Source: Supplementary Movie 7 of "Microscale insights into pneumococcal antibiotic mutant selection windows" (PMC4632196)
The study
The authors expose bacteria, mainly Streptococcus pneumoniae, to inhibitory concentrations of different antibiotics and follow growth, gene expression activity and survival, in bulk cultures and in single cells under the microscope.

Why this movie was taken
It applies the single-cell approach to an unrelated bacterium. The cells are Escherichia coli MC1061, from a culture started from an isolated single colony. They lie on a 10% polyacrylamide slide that was incubated in LB medium containing 10 µg/ml rifampicin, an antibiotic that targets RNA polymerase and so inhibits mRNA synthesis. Single panel, phase contrast only: no fluorescent marker, intact cells look dark on a grey background. There is no untreated control in this movie. The printed clock (hours:minutes) runs from 01:00 to 21:00, counted from the start of cultivation; the first hour was needed for conditions in the slide to stabilise. The methods give one phase contrast image every 10 min, at 37 °C, for time-lapses of this kind. Scale bar 10 µm.

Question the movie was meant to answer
How do individual E. coli cells behave over time in the presence of rifampicin, and how do the cells in the field compare with one another?

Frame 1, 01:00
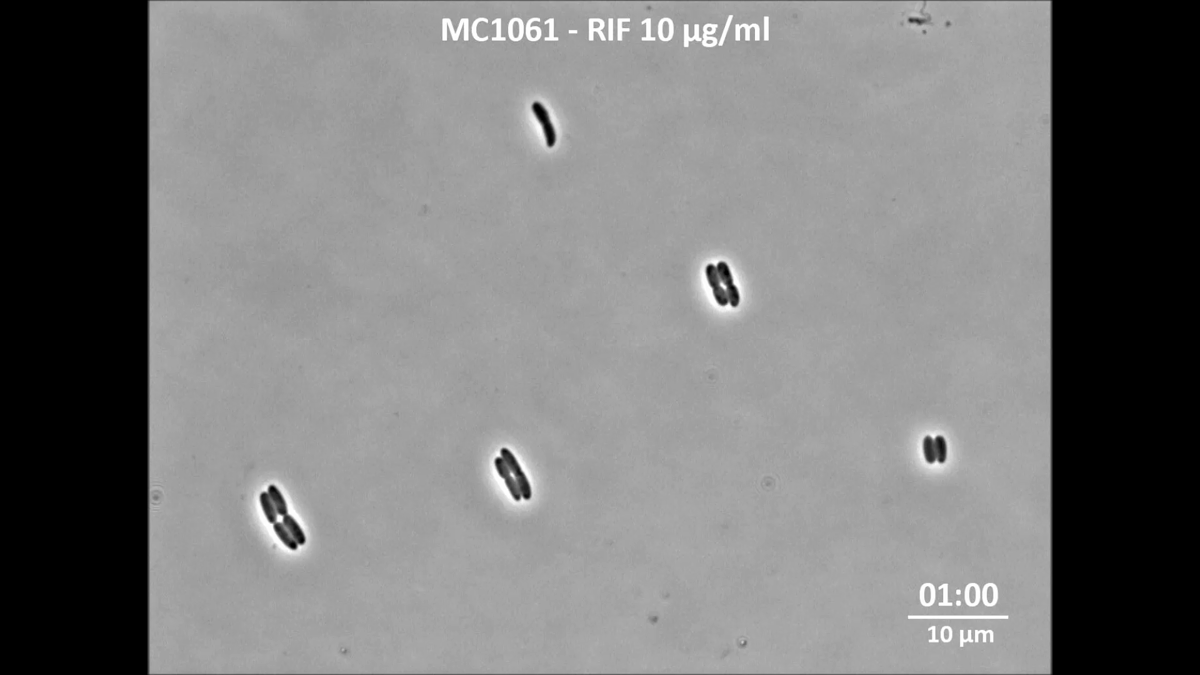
These are Escherichia coli cells, Gram-negative rods that grow by elongating and divide by building a septum at midcell. Growth depends on RNA polymerase: most bacterial mRNAs last only minutes, so ribosomes need a constant supply of new transcripts. Rifampicin binds the polymerase β subunit (RpoB) and blocks the growing RNA after two or three nucleotides, halting new transcription while elongation already under way can finish. The outer membrane slows its entry, and 10 µg/ml is probably close to the inhibitory concentration for E. coli, so small differences between cells could matter. The experiment asks whether individuals stop, die or keep growing.

After an hour, every cell is phase-dark with a sharp outline, so the envelopes appear intact, although this does not prove viability. Four small groups of short rods lie side by side, one a pair and others with about four cells. That is the usual arrangement of early E. coli microcolonies, so these founders probably divided once or twice before filming began; whether they did so in the drug cannot be seen. The one solitary cell is different: about 5 µm long, slightly curved, with no clear septum, and evenly darker than the paler, mottled grouped cells. It may be denser or at another growth stage. A single frame cannot show who is still growing.

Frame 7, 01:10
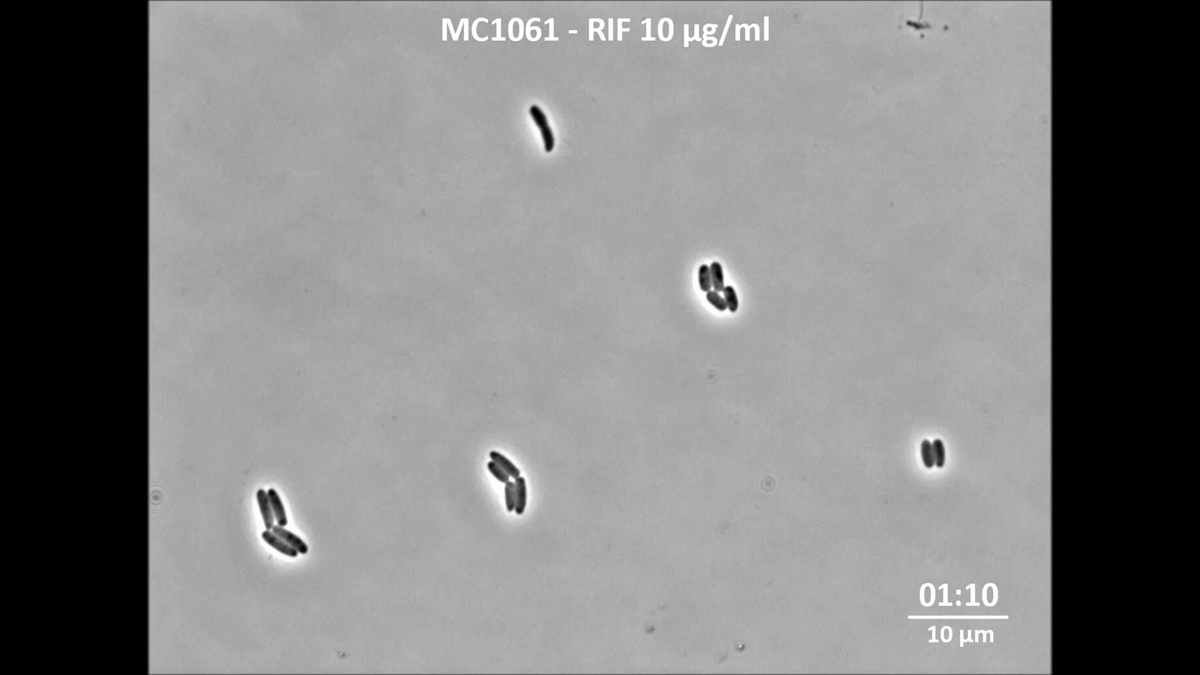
The grouped cells are still growing after an hour on rifampicin. Rods in the two four-cell groups farthest from the solitary cell lengthen by about a fifth in ten minutes. Existing mRNA should be used up within minutes under a complete block, so this growth probably means RNA polymerase is only partly inhibited, perhaps because the outer membrane keeps the internal drug level low.

All three four-cell groups also bend sharply between their end-to-end pairs. The daughters are probably coming apart at their poles: the shared wall is cut, and elongating neighbours push each other off line. In two groups the junctions looked partly joined before and are now open, so septation or cell separation was probably finishing there.

The two-cell group barely lengthens, and the solitary dark cell keeps its shape and gains at most 0.2 µm. The cells already differ, though ten minutes cannot separate arrest from slow growth.

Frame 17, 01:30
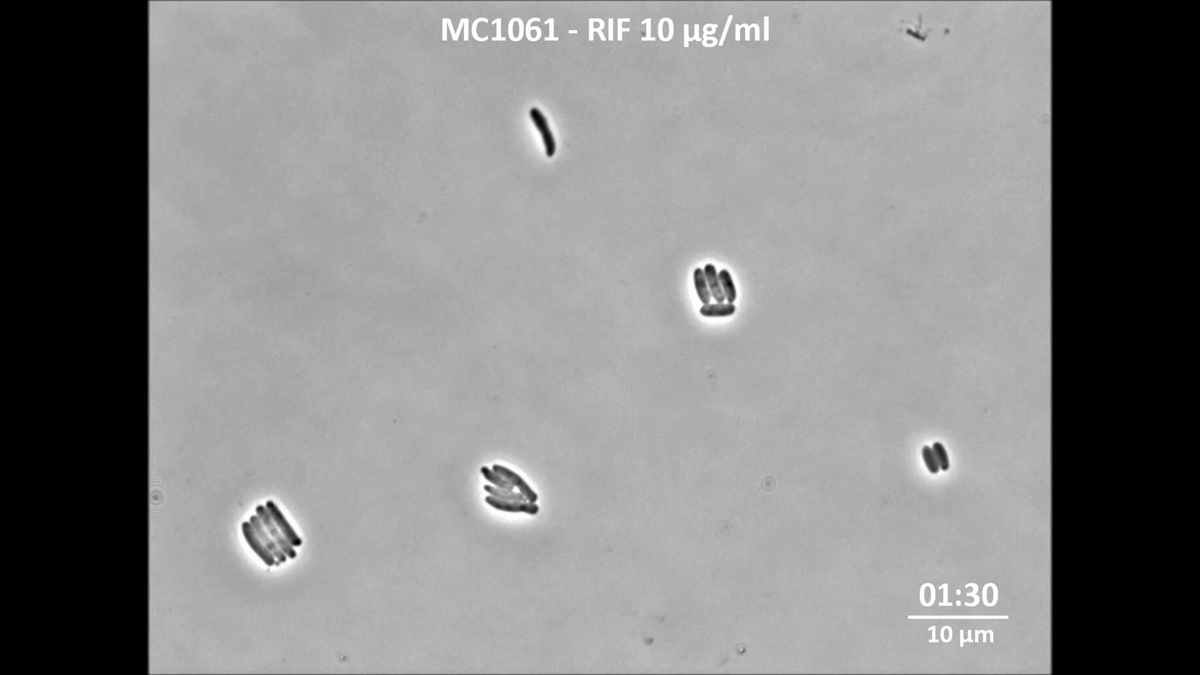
The cells of the three four-cell groups keep making envelope, so transcription in them is probably still adequate. Over twenty minutes their rods lengthen by roughly a third, from about 3-4 µm to 4-5 µm, with no new cells. At that pace length would double in around 45-50 min, slower than typical for E. coli in LB at 37 °C, but without an untreated control the slowing cannot be credited to rifampicin.

The end-to-end pairs also fold alongside each other. The middle group closes like a hinge at the shared poles, and the group beside it then becomes a four-rod raft. In the third, three rods align and the fourth lies across their ends. Such sliding is common in early E. coli microcolonies; elongation, cell-cell attraction and confinement probably drive it.

The two-cell group shifts slightly but stays near 3 µm, and the solitary dark cell lengthens little, if at all. This strengthens the case for real differences, perhaps in drug uptake, efflux or starting state.

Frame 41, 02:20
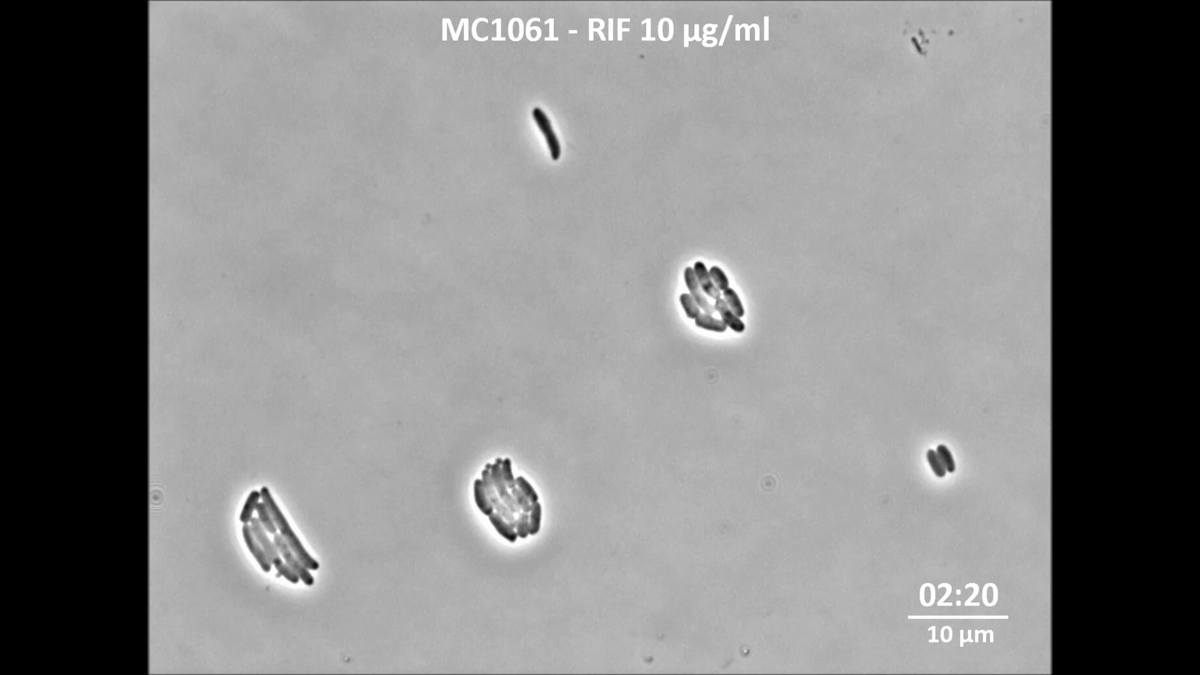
The three four-cell groups have now completed another division cycle, so they can divide as well as elongate on rifampicin. Each becomes a cluster of about seven or eight rods covering nearly twice the area, a doubling in roughly 50-65 min and so a little slower than in the previous twenty minutes. A cycle like this needs sustained synthesis of new protein, so RNA polymerase must still be working in these cells. Rare resistance mutations, around one in 10⁸ cells, are unlikely to explain growth from three of five founders; incomplete inhibition shared by them is more probable.

Division also reshapes the clusters: in the middle one a new daughter kinks outward around 01:50, then swings alongside its siblings, and in the group beside it an end cell protrudes and folds back by 02:20.

The pair and the solitary dark cell do not divide. The pair stays just over 3 µm long, but the solitary cell creeps from about 5.3 to 5.7 µm, so it is growing, several times more slowly than the clusters, rather than arrested. Both remain intact, although damage from before filming could still explain their slowness.

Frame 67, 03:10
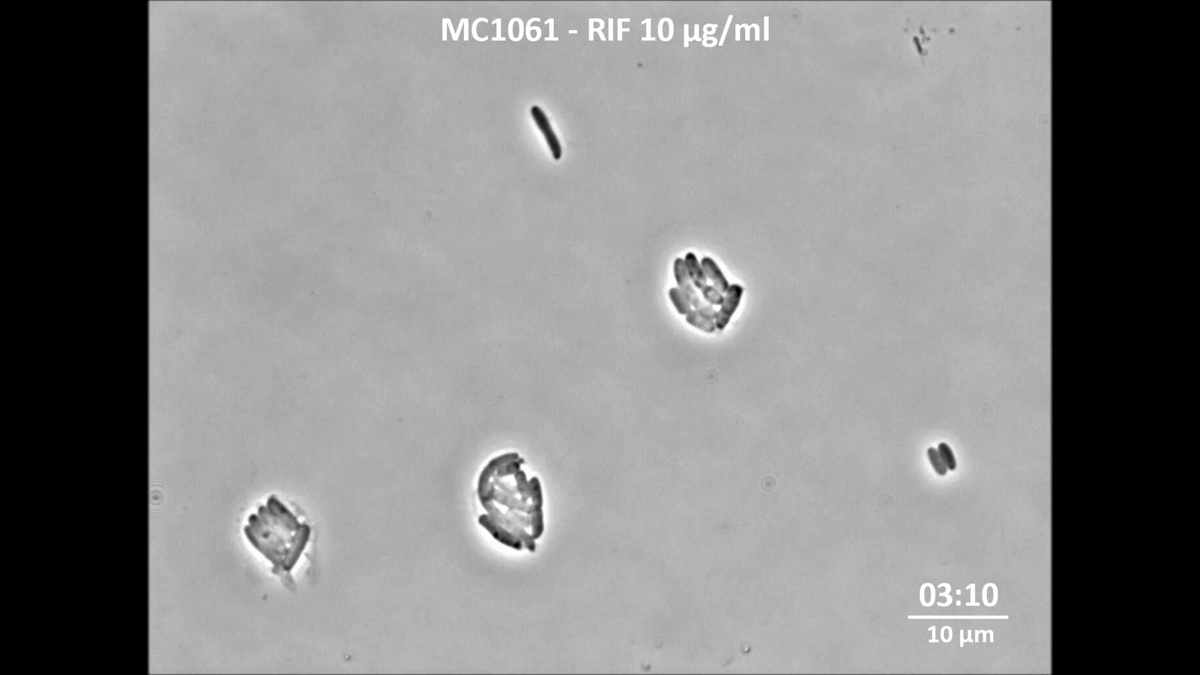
The growing microcolonies abruptly lose ground. Between 02:30 and 02:40 the raft farthest from the pair collapses from a long, neat stack into a compact clump, losing about two fifths of its area and leaving pale material where its outer rods lay. The neighbouring cluster also loses cells from one flank and leaves a faint outline there. Several cells have probably lysed, leaving phase-pale envelopes and debris; some may instead have slid into another layer, leaving traces in the gel. Lysis is not rifampicin's usual quick effect, so imbalanced envelope synthesis or mechanical stress under confinement is only a guess.

The remaining cells are not all arrested: in the neighbouring cluster, a curved row extends until 03:00, then folds back by 03:10, opening gaps. The third cluster grows until 02:40, then contracts as its end cell swings alongside the others with a little debris beside it; one of its outer rods is pale by 03:10, probably beginning to leak. It ends only about a sixth larger, so the earlier doubling does not persist.

The solitary dark cell keeps creeping, to about 6 µm. The pair keeps its size, but the cell on the side facing the colonies is paler than its partner, so it is probably losing dry mass or taking up water. Rupture here falls on the growing groups.

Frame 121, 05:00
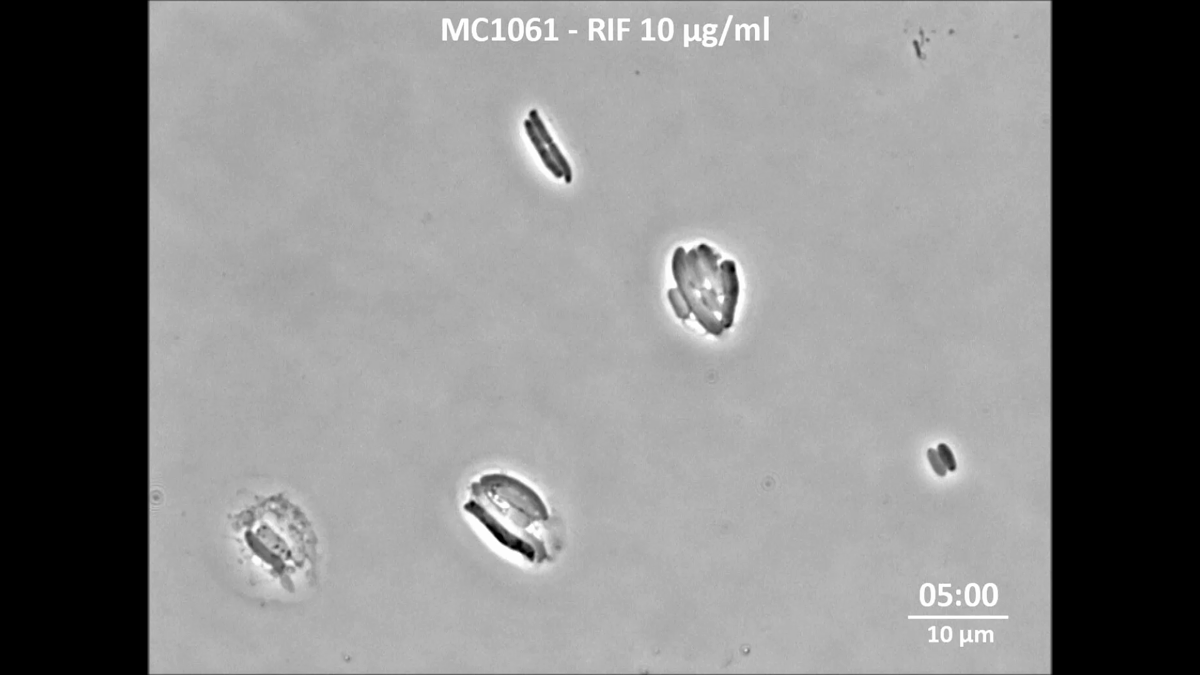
The solitary dark cell leaves its slow phase and divides. It has crept from about 4.8 µm at the start to 6.4 µm at 03:40, then accelerates to roughly 8.5 µm by 04:20 and has two kinked daughters by 04:40, which lie side by side by 04:50. Its long lag was therefore slow growth rather than a standstill, and growth from 03:40 to 04:40 is fast enough to lengthen it by about 70%. It may have been adjusting to the drug or leaving a dormant state; a preexisting *rpoB* resistance mutation is possible, but one division cannot show it.

Meanwhile the colonies that grew first are dying. In the one farthest from the pair, a cell bulges at 03:40, and most rods have given way to granular debris by 04:20; another pales by 05:00. This makes lysis much more likely than sliding. The neighbouring colony expands until 03:50, then loses flank cells and keeps a dark row beside a broadened, paler cell, probably reflecting a weakening envelope. The third colony leaves one empty, bright-outlined ghost at its margin by 03:20, while its other rods lengthen and broaden with little net expansion. In the pair, one cell goes on paling while its partner stays dark, and neither grows. Early growth therefore did not predict survival.

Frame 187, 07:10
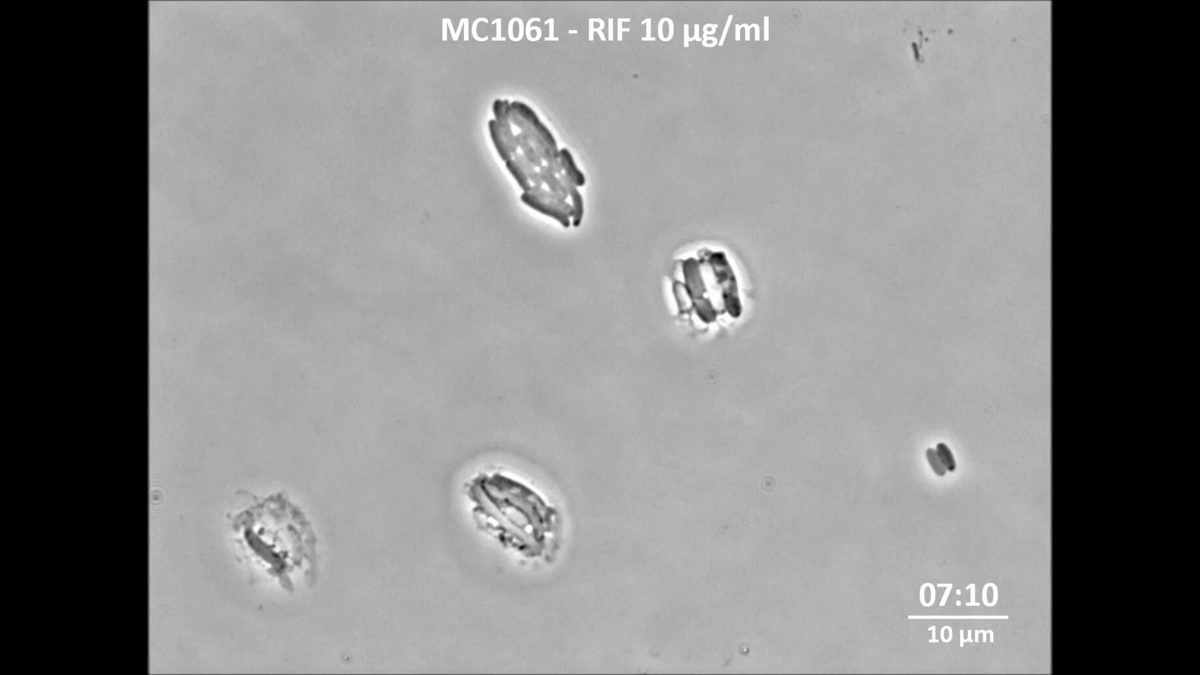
The descendants of the solitary dark cell are now in sustained growth on rifampicin. Its two daughters have divided into four by 05:20, fold into a stack by 05:30, and form a tight microcolony of roughly a dozen or more phase-dark rods by 07:10. Its area rises about fivefold in 130 min, a doubling time near 55 min on average, though it lengthens from under 50 min in the first hour to nearly 70 min in the last. Repeated cycles need continuous transcription, which makes heritable resistance such as an *rpoB* mutation more plausible. Drug decay is also possible, though, and the long lag more likely reflects slow waking than resistance itself.

The older colonies keep dying. The third loses its flank cells between 05:10 and 05:20, leaving pale, outlined ghosts; its dark outer rod turns patchy by 07:00, while an evenly grey rod beside it still holds its contents at 07:10. In its neighbour, the dark row swells into a rounded bulge at 06:00 and is debris by 06:10, as if turgor pushed the membrane through a locally weakened wall. The broadened cell beside it then turns patchy. In the farthest colony one dark rod persists among debris. The pair does not grow; its paler cell has lost about half its starting contrast by 06:00 and then holds steady.

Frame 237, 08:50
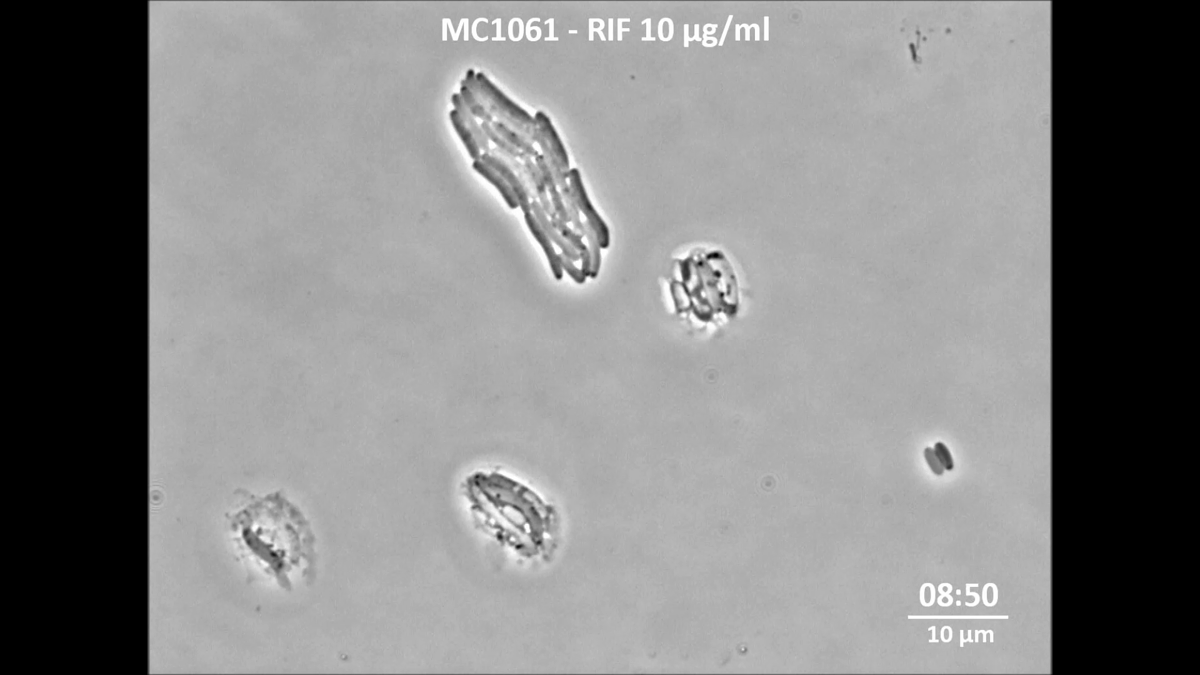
The descendants of the solitary cell keep growing and show no lysis, more than four hours after its first filmed division; the other colonies began losing cells within about an hour of reaching seven or eight cells. This supports a lasting, inherited difference such as an *rpoB* mutation, although the movie cannot identify it. Colony area rises about 2.2-fold in 100 min, a doubling time near 85 min and slower than before. Partial inhibition, a fitness cost or overlapping cells could explain this. The colony lengthens from about 15 to 24 µm as aligned rods push along their shared axis, and by 08:50 flank cells bow outward, probably because elongation under crowding makes the pack buckle. Several edge rods are now 6-8 µm long, so division may be lagging behind growth.

In the colony beside it, the grey rod that was intact at 07:10 turns patchy by 07:20, and its neighbour fades to a granule-bearing envelope by 08:50, probably as cytoplasm leaks and protein condenses. The pair neither grows nor bursts; one cell remains much paler than the other.

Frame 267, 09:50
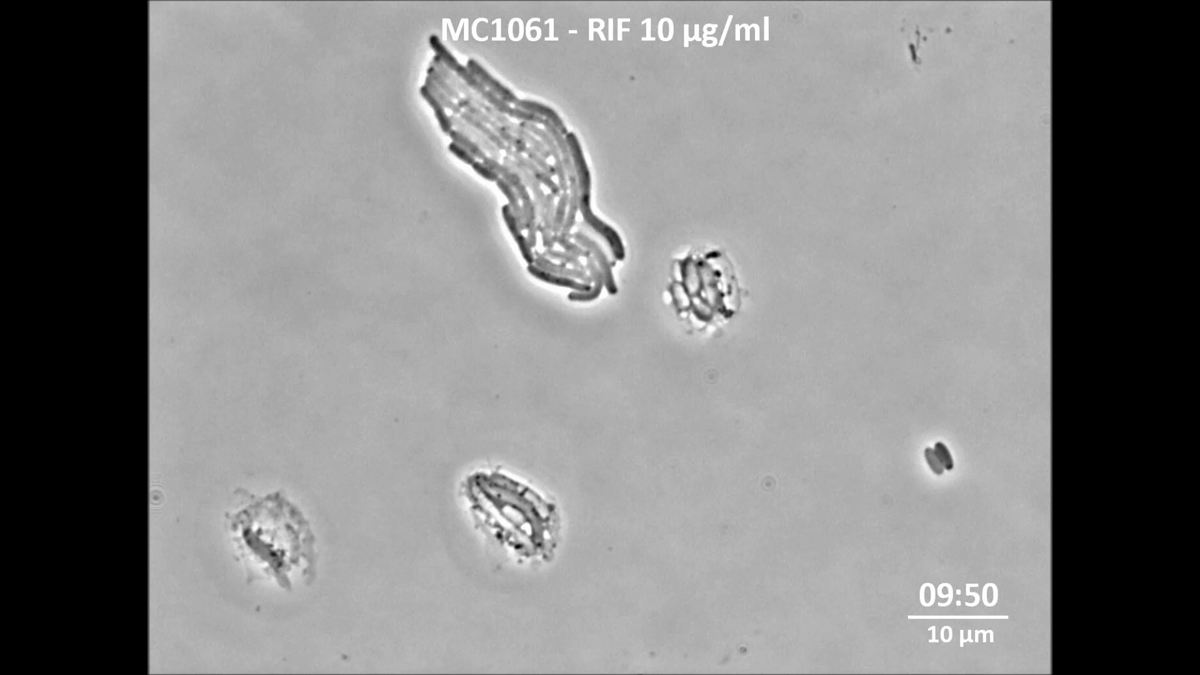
The solitary cell's descendants keep making envelope without visible lysis, now about five hours after their first filmed division. Their colony lengthens from about 24 to 31 µm in the hour and covers about half as much area again, a doubling time near 100 min against about 85 before. Growth is sustained but still slowing, so it is not escaping the restraint as it would if the drug were quickly disappearing. That fits stable tolerance better than rapid drug loss, though it still cannot identify an *rpoB* mutation.

The packed rods also buckle. At the end facing the dead colony, one rod hooks inward from 09:00, its neighbours tilt across the colony axis by 09:20, and a long flank rod or end-to-end chain bows outward by 09:40. Continuing elongation against neighbours and gel probably compresses the rods until they bend. Inner cells look paler than edge cells, but crowding alters phase contrast, so this need not mean lysis.

The broken-down colonies change little and show no regrowth; the pair keeps its outlines and does not grow.

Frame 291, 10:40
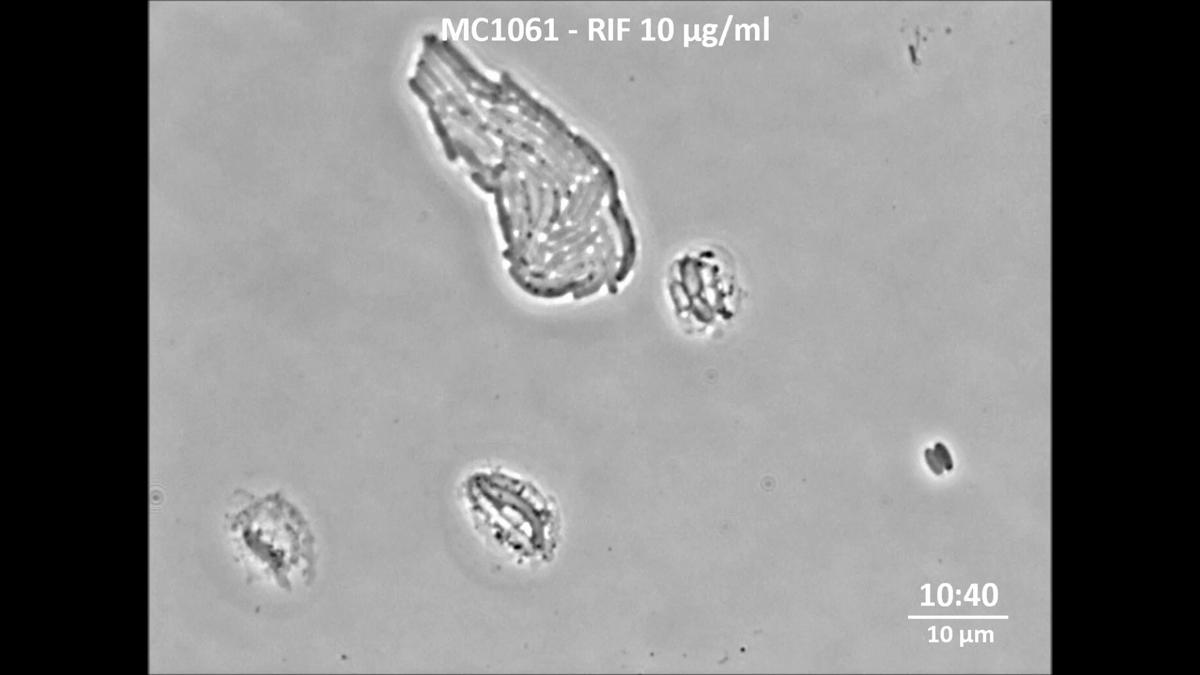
The descendants of the solitary cell keep growing, but the colony now broadens instead of lengthening. It stays near 31 µm long for fifty minutes, while its half nearest the dead colony widens from roughly 8 to 13 µm. Total area rises by a little over a quarter, about the same added area per hour as before on a larger colony, so growth per cell has slowed as well as been redirected.

Buckling does the redirecting. The rods tilted across the axis spread into a fan by 10:10 and fill the bent end by 10:30, while the bowed flank row is drawn toward a smoother, rounded margin. The pack becomes patches of rods pointing different ways, as in other crowded *E. coli* colonies, where growth breaks aligned files into microdomains and turns edge cells tangential (PMC6180060).

Small dark spots become more frequent inside the colony and along its edge from 10:20, and one rod on the concave flank broadens and greys. The spots could be condensed material, cell overlaps or a focus effect, and the broad rod may be a weakening cell; I see no ghosts. The broken-down colonies do not change. The pair does not grow, but its pale cell begins to darken again.

